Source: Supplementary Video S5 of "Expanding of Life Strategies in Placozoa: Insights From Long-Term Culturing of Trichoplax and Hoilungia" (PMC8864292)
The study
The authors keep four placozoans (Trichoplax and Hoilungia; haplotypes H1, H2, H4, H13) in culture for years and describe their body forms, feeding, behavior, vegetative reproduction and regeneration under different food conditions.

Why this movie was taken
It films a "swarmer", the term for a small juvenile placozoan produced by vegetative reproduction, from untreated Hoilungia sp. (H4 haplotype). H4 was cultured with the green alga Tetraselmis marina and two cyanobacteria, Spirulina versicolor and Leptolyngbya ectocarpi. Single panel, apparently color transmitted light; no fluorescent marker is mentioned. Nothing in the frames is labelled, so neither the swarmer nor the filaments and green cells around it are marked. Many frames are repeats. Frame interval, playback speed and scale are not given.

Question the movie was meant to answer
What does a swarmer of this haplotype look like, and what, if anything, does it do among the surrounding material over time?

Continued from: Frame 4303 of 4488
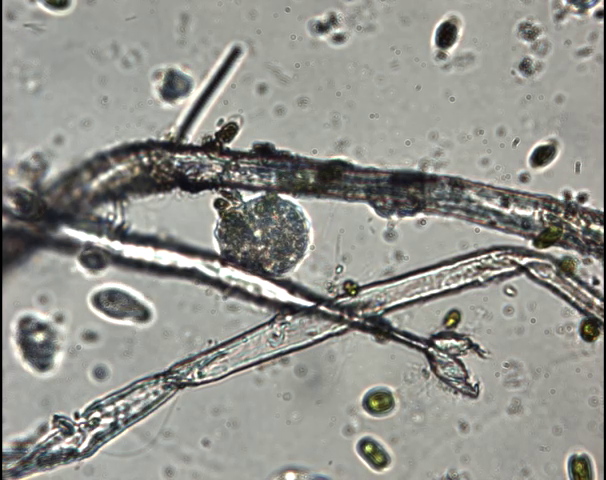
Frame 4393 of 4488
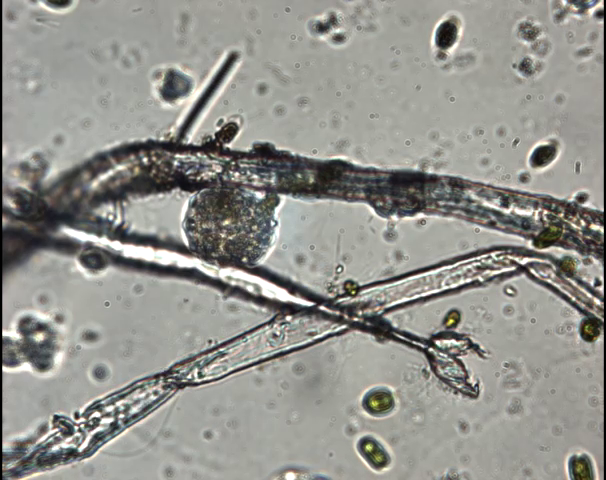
The swarmer glides steadily along the upper filament, covering the algal pair while uncovering the two-lobed alga behind it. The dent in its leading margin disappears by about frame 4333 as it passes over the exposed pair member, so the dent was probably brief yielding around an obstacle. The body then advances at a nearly even pace without stretching while still pivoting in its own plane, by roughly 35 degrees, and its granules turn with it. That favours traction by unresolved cilia over rolling.

The two-lobed alga first shows as a green patch within the body's outline, then emerges at the trailing edge by frames 4378 to 4393, in nearly the same place and still green. This strongly supports covering in place over uptake; no lysis is visible, though partial external digestion cannot be excluded. As the alga clears, the trailing margin becomes angular and notched, perhaps from local contraction or brief adhesion to it. The pair now shows only as dark patches through the body.

The trichome continues its slow retreat. The probable ciliate swims to a distant granular clump and passes across it, without touching the swarmer.

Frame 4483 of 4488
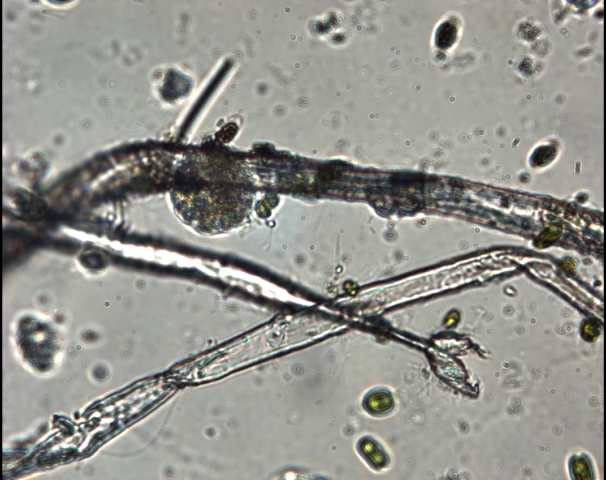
The swarmer finishes uncovering the two-lobed alga, then turns and begins another crossing of the upper filament. It edges along the filament until about frame 4438, and its angular trailing margin rounds up as the alga comes free, so that notch was probably brief adhesion or yielding. It hardly moves until frame 4453, then travels quickly: its rear leaves the lower filament by frame 4468, and its front spreads across most of the upper filament's width by frame 4483. Front and rear shift together without a stretched lobe, which again favours gliding on unresolved cilia. The filament's dark edge still cuts across the body, so it is probably passing beneath.

The two-lobed alga stays in place, whole and green, with fine strands nearby that could be mucus. The algal pair does not appear in the vacated gap and may still be hidden or carried; uptake is not shown.

The trichome keeps retreating slowly, and the probable ciliate has left the granular clump. The swarmer thus ends still exploring, without demonstrated feeding or settlement.

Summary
The swarmer is probably a small juvenile placozoan, with no muscles or synaptic nervous system. In other placozoan work, epithelial cells contract by actomyosin and cilia drive gliding; here its shape changes and travel fit those two processes, though neither is resolved. No time scale is given, so times are frame numbers.

To about frame 2287 it stays near the upper filament, repeatedly tightening, spreading and folding, and it covers and uncovers algae; it touches the lower filament briefly near 1065. By frames 2551 to 2617 it crosses to the lower filament, then returns by way of a stretched lobe (2821 to 3061). It passes to the outer side of the upper filament (3094 to 3439), comes back (3553 to 3655), straddles the lower filament by 3826 and re-enters the gap by 4051. It then covers both algal groups (4177 to 4393), uncovers the two-lobed alga and begins another crossing at 4483. From about 3826 its granules keep their arrangement while the body travels or pivots in its own plane, which favours ciliary gliding over rolling. Algae that reappear are still pigmented and look whole. A loose green body on the filament is pushed from its outer to its inner side during the outward crossing, and shifts again near 4177.

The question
The movie answers this partly. If the unlabelled granular body is the swarmer, it is a compact, rounded juvenile packed with granules and inclusions (frames 1 and 3826). It is active: it changes shape (334, 1065, 2287), travels between filaments (2683, 3439, 3826) and repeatedly covers and releases algae (887, 1531, 4393). It explores locally and revisits the same filaments, with no visible settlement. Its outline is about 40% larger and nearly circular from 3826 on than at frame 1, so it may stay relaxed or partly flattened late on, but thickness is not measurable. Feeding is not demonstrated; uptake is unlikely for the cells that re-emerge. In Trichoplax, lysis begins 4 to 20 seconds after gliding stops over algae and releases their pigment (PMC4558020); no such release is seen here, though partial external digestion cannot be excluded. Cilia, tissue layers, true size and speed remain unresolved, as does whether it passes above or beneath the filaments.

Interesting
1. The swarmer mostly deforms in place at first, its outline swinging by about a quarter to a third, but after about frame 2500 it travels, and from about 3600 it does so with little shape change, pivoting one way and then the other (4049 to 4393). It may switch between contractile probing and ciliary gliding. I am moderately sure of the pattern, less of the mechanism. High-speed imaging of cilia, with separate inhibition of myosin and of ciliary beating, would test it.

2. Algae covered by the swarmer reappear whole, including the walled outer-side cell covered from about frame 3160 and exposed again by 3610. It may be sampling food, or its cilia may never stop long enough for digestion. Release is clear; the reason is a guess. Chlorophyll and membrane-integrity imaging, comparing fed and starved swarmers, would help.

3. Round inclusions line the margin opposite the notch at 2287, and a scalloped margin appears later. They could be lipid-rich spheres or bulging cells, redistributed by contraction. Confidence is low, because a turn in depth could look similar. Lipid and membrane dyes, with three-dimensional imaging, could distinguish these.

